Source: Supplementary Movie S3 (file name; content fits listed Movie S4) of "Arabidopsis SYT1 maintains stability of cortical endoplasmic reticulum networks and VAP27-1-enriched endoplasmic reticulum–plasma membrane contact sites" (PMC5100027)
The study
The authors examine two plant proteins, SYT1 and VAP27-1, at contact sites between the endoplasmic reticulum (ER) and the plasma membrane, and ask how they relate.

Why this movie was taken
It probably belongs to the FRAP (photobleaching) experiments on leaf cells of 4-week-old Arabidopsis stably expressing VAP27-1–YFP (green), which labels the ER and puncta at ER–plasma membrane contact sites. Plants were wild type (Col-0) or the SYT1 null mutant syt1-2. Confocal scans were 3 s apart; 0 s is the first image after bleaching. The first and last frames (-18 and 72 sec) differ in framing and scale bar position, so clips probably follow one another; which genotype is which is not known from these frames. Scale bar probably 2 µm, as in the related figure.

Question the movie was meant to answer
How do VAP27-1–YFP puncta behave before and after photobleaching, and does this differ between clips?

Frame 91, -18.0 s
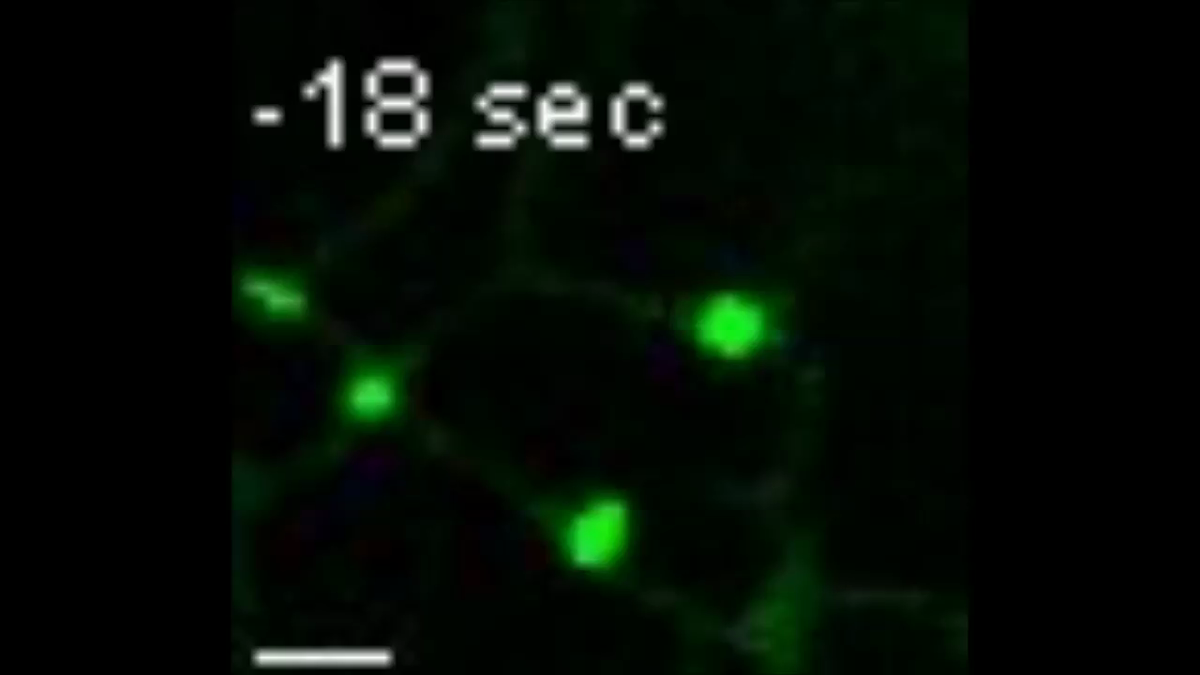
The cortical ER of a wild-type leaf cell, a network of thin tubules just beneath the plasma membrane, is held to that membrane at a few fixed contact sites. The title that opens the movie names this as photobleaching of VAP27-1–YFP in the Col-0 background, so the reporter is a tail-anchored ER protein that can diffuse along the ER membrane but gathers where ER and plasma membrane are bridged. Other work shows that VAP27-1 associates there with the actin-binding protein NET3C and the cytoskeleton, while SYT1, itself anchored in the ER, reaches the plasma membrane lipids through its C2 domains [PMC6547045].

Before bleaching, VAP27-1 is strongly concentrated in four compact puncta, while the tubules joining them are barely visible. The puncta lie on or beside these threads, and one sits where several meet, as expected if contacts pin the network at set points. Such contrast suggests that binding partners retain the protein locally, though a single frame cannot show how tightly.

Bleaching will test that: fluorescence returns only if unbleached VAP27-1 arrives from the surrounding ER and exchanges with bleached molecules. Little return would mean stable retention or poor supply. This cell has SYT1, so it gives the baseline: if SYT1 helps organise these sites, its loss could alter exchange or make the puncta wander.

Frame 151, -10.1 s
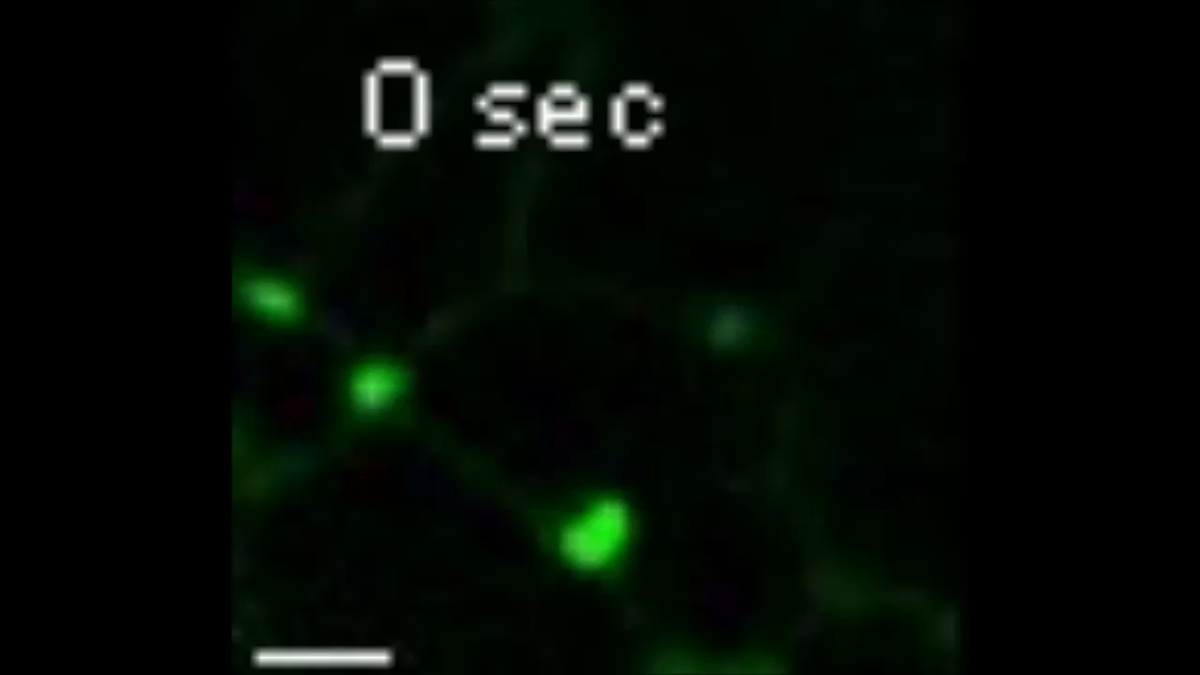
The bleaching laser has now destroyed most of the VAP27-1 fluorescence at one contact site. By the movie's own clock this is 0 s, after 15 s of pre-bleach scans. Only the site beside the right-hand tubules collapses to a faint remnant, between -3 and 0 s. The protein is presumably still there but dark, so this is not disassembly.

Before the bleach, all four puncta held position and stayed bright while the thin ER near the lower right shifted, its patch opening into a looped junction. That contrast supports the idea that contact sites are anchored while tubules between them remodel, although 15 s is short.

The three untouched puncta remain bright, so they have not visibly drained into the bleached site and can serve as references. Tubules next to it also look fainter, probably because some of their mobile VAP27-1 was bleached too, which would leave less nearby protein for refilling. Exchange cannot be judged from this first image.

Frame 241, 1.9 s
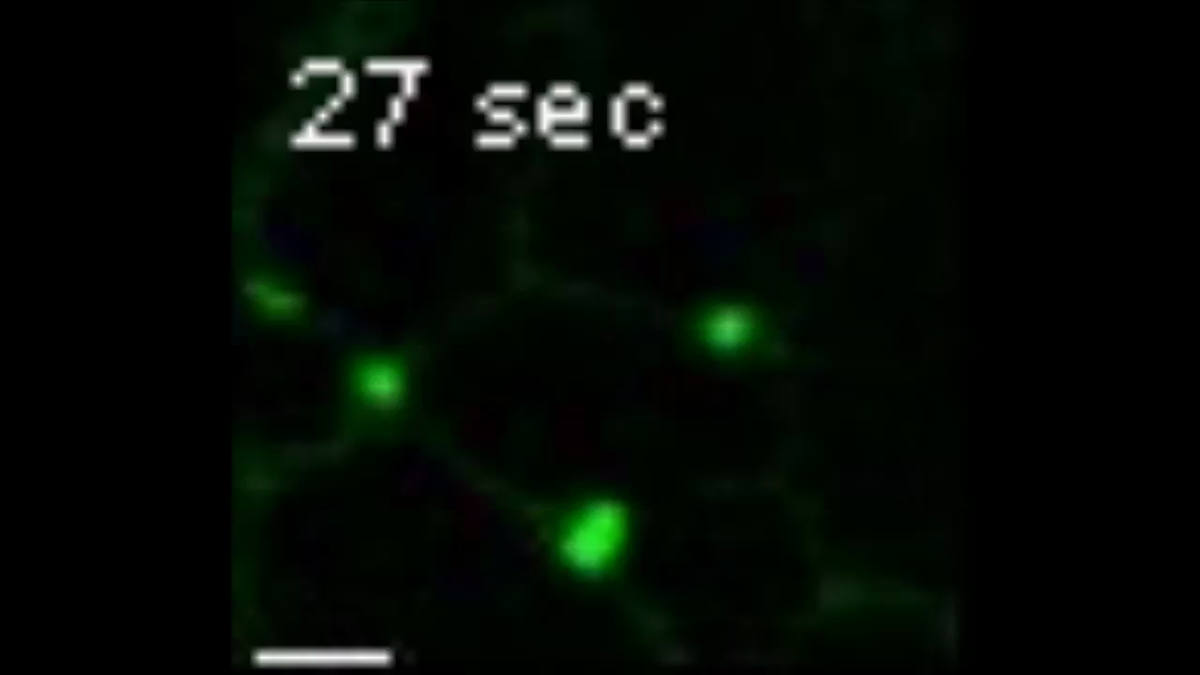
VAP27-1 is being replaced at the bleached contact site: by 27 s on the movie's clock its punctum has regained a little under half of its summed pre-bleach signal, up from about 17% in the first image after bleaching. It now nearly matches the unbleached site at the tubule junction, but that site was dimmer from the start, so the match is not full recovery. The signal rises gradually through 3, 9, 12 and 21 s without moving, so the site apparently persists while its molecules turn over. This weakens the idea that VAP27-1 is locked in place.

The source is probably unbleached VAP27-1 diffusing through the connected ER, whose thin tubule to the site is visible again. In other plant cells a soluble ER lumen protein refills a bleached area with a half-time of 0.5–5 s [PMC5853952]; the slower return here suggests repeated binding and release by partners, although membrane diffusion and sparse supply through faint tubules could also limit it.

Two of the untouched puncta stay bright and fixed, while the one at the left edge falls to a little over half its pre-bleach signal, through protein loss, scan bleaching or focus change. A small extra VAP27-1 focus appears about 1.6 µm from it at 24 s (if the bar is 2 µm) and is gone at 27 s, so mobile or out-of-plane bodies occur in wild type too. Tubules near the lower edge keep remodelling between the stationary sites.

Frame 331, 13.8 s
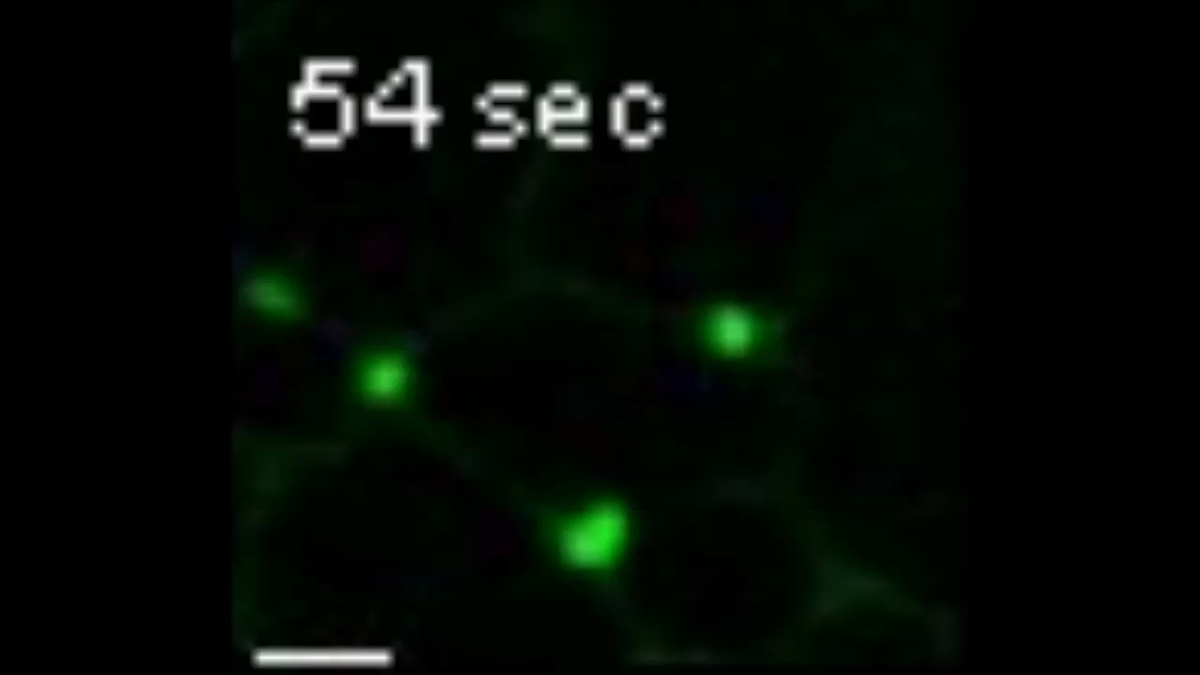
VAP27-1 keeps entering the bleached contact site, but more slowly. Between 27 and 54 s its punctum rises from a little under half to about 54% of its summed pre-bleach signal, so most of the visible recovery so far came in the first half minute. As bleached molecules are replaced, the difference between site and supply shrinks and net gain slows, even though binding and release probably continue. The gain is larger than it looks, because the unbleached puncta lose signal over the same scans: measured against them, the site has recovered roughly two thirds. It has not reached its starting level or a clear plateau, although it now exceeds the junction site, which was dimmer from the start. The shortfall could reflect slow exchange, a retained fraction or fluorophore lost from the local pool.

All four puncta stay in place while the faint tubules shift subtly, especially around the lower-right junction, which again fits fixed sites with exchanging molecules. The left-edge punctum becomes rounder and holds near 60% of its pre-bleach signal. Its neighbours have dimmed too, the junction site by about a fifth and the largest by about 15% since before the bleach, so scan bleaching probably contributes everywhere, while the left site's larger loss also needs focus, shape or protein loss.

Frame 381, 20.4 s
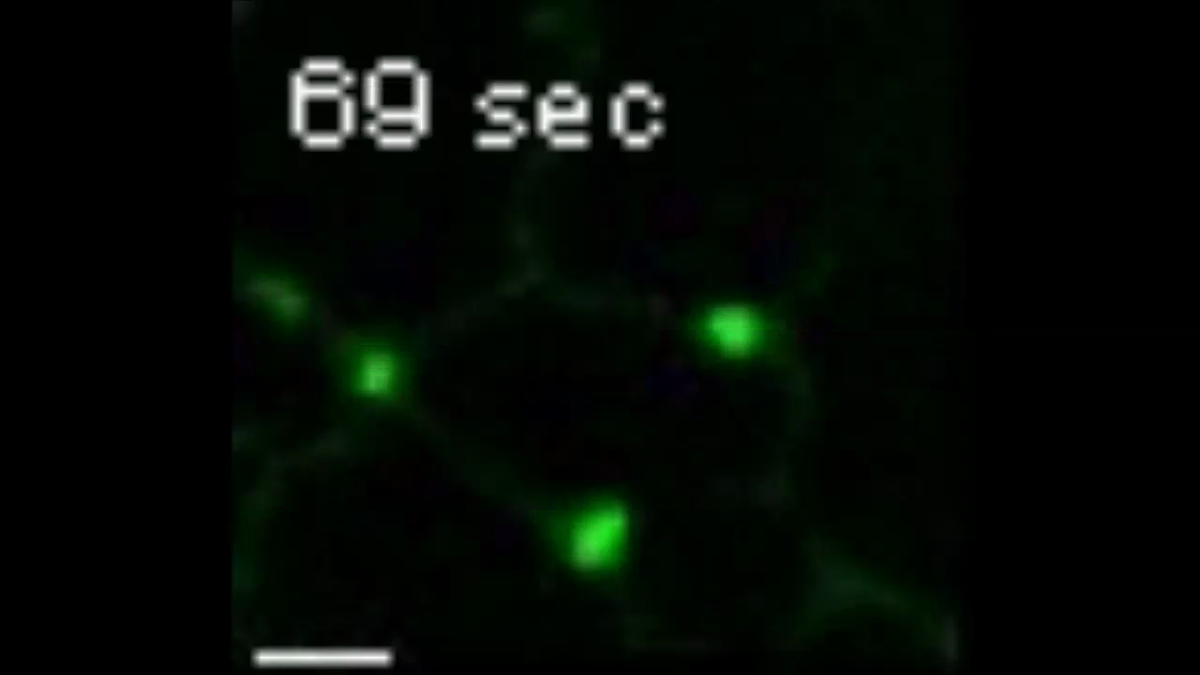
VAP27-1 is still accumulating at the bleached contact site. Between 54 and 69 s its punctum broadens and its summed signal rises from about 54% to 64% of the pre-bleach level, with most of the step near 60 s, while the unbleached puncta dim slightly. Measured against those neighbours, recovery is about 80% by 69 s and shows no plateau. Most of the visible VAP27-1 pool there is therefore exchangeable; the final level, and any small tightly held fraction, cannot be read from this clip.

The surrounding ER keeps remodelling. The faint arch that closed a small loop near the lower-right junction weakens after 57 s and is hardly visible by 69 s, while the tubule descending from the bleached site becomes easier to follow. The arch may have slid into that tubule, retracted or left the focal plane. The puncta shift little meanwhile, so contacts remain steadier than the membrane between them.

The left-edge site alternates between round and elongated and is dimmer by 69 s, at about half its pre-bleach signal. Its changing shape suggests local movement or focus on top of scan bleaching, but loss of VAP27-1 remains possible.

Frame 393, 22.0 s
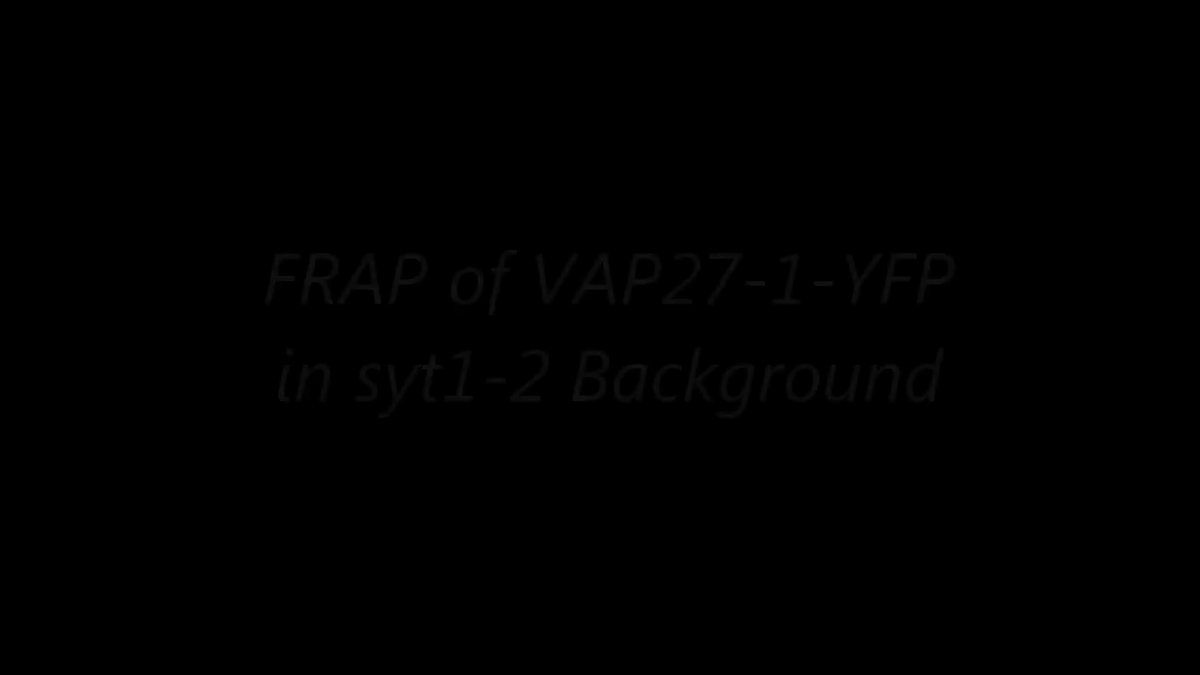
No cell is visible here: a title card announces VAP27-1–YFP photobleaching in the *syt1-2* background, so the next clip should come from plants lacking SYT1. The preceding clip opened with its own title, naming VAP27-1–YFP in Col-0, so the movie pairs wild type with mutant.

The wild-type clip is the baseline: contact sites held nearly still while neighbouring ER tubules remodelled, and VAP27-1 at one site recovered to almost half its starting signal in about half a minute and was still rising at 69 s.

Losing SYT1 could act in two separable ways. If SYT1 mainly helps tether cortical ER to the plasma membrane, puncta may drift or change shape and tubules may become less steady, even with similar recovery. If it helps retain VAP27-1, exchange should be faster or more complete. Similar behaviour in both would suggest that NET3C, the cytoskeleton or other tethers suffice. One site per genotype can only illustrate such differences.

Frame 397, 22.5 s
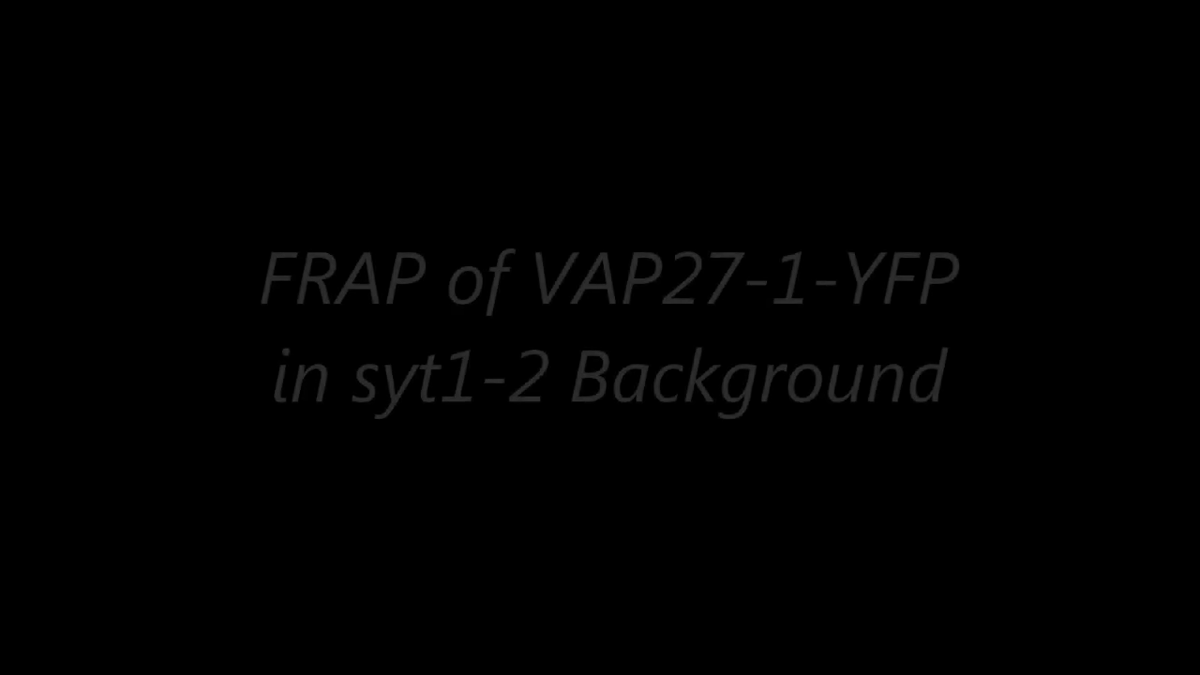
The cell remains out of view: the title naming VAP27-1–YFP photobleaching in *syt1-2* only becomes more legible, so this interval adds no evidence about how contact sites behave without SYT1. The wild-type baseline from the preceding clip, titled Col-0, is unchanged.

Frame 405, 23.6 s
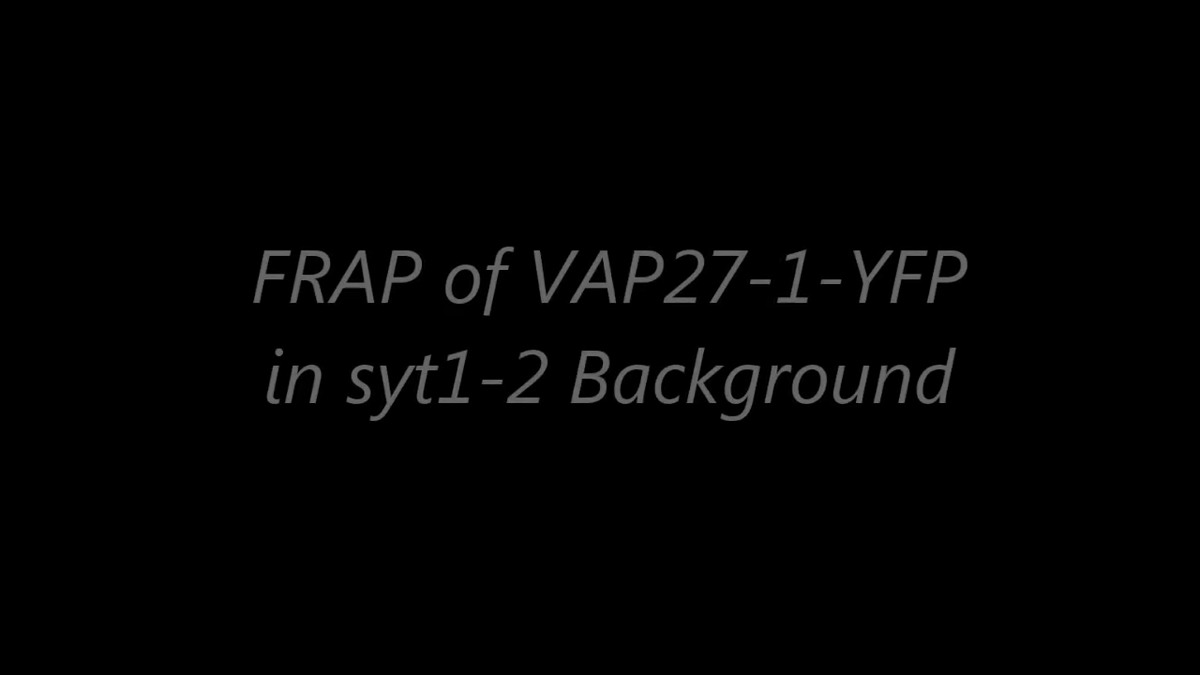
The *syt1-2* cell is still not in view: the same title for VAP27-1–YFP photobleaching is on screen, so this interval shows nothing of the ER or its contact sites and leaves the effect of losing SYT1 untested against the Col-0 clip.

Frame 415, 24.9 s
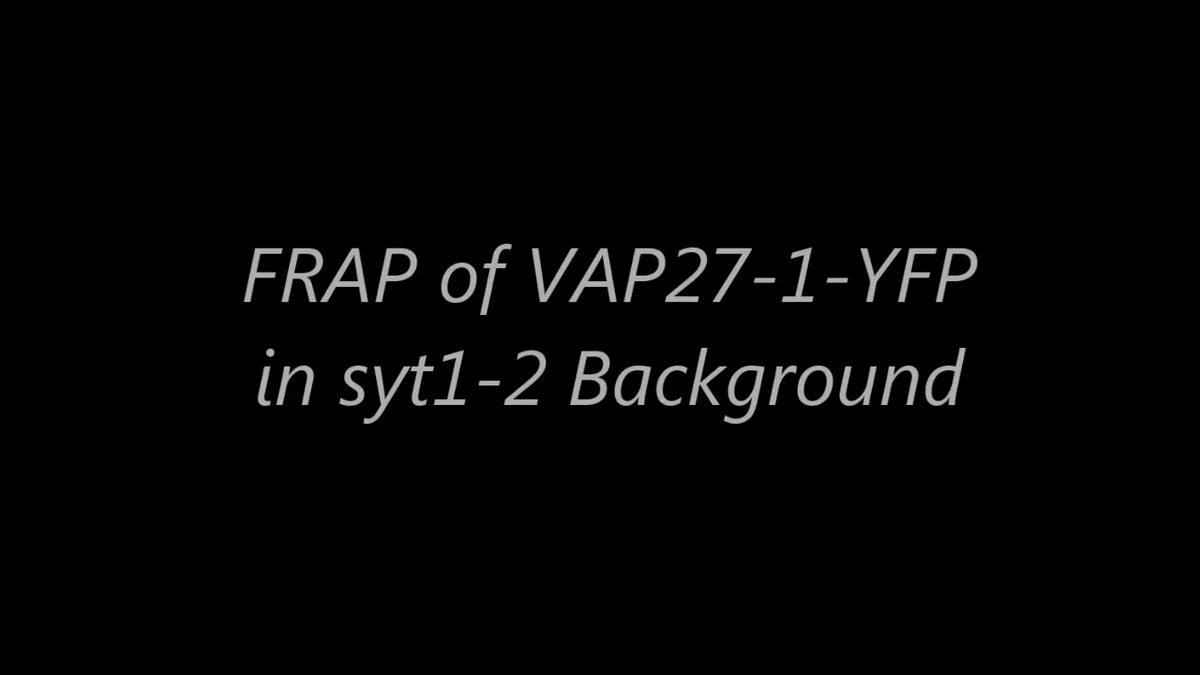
No ER or contact site of the *syt1-2* cell has appeared yet: only the title for its VAP27-1–YFP photobleaching is on screen, so the effect of losing SYT1 on VAP27-1 exchange or on the steadiness of contact sites remains untested, and the earlier readings stand unchanged.

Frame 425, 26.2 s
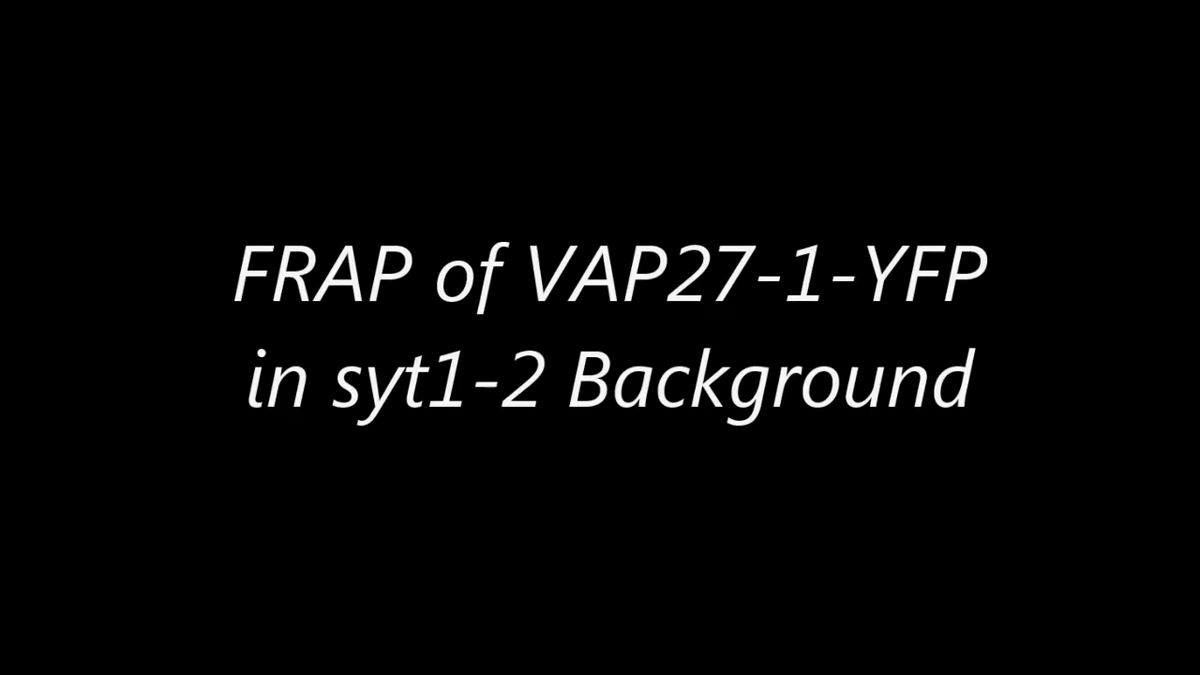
The *syt1-2* cell has still not appeared: the title for its VAP27-1–YFP photobleaching remains the only thing on screen, so this interval says nothing about how VAP27-1 exchanges, or how steady the contact sites are, when SYT1 is missing. The Col-0 clip stands as the baseline.

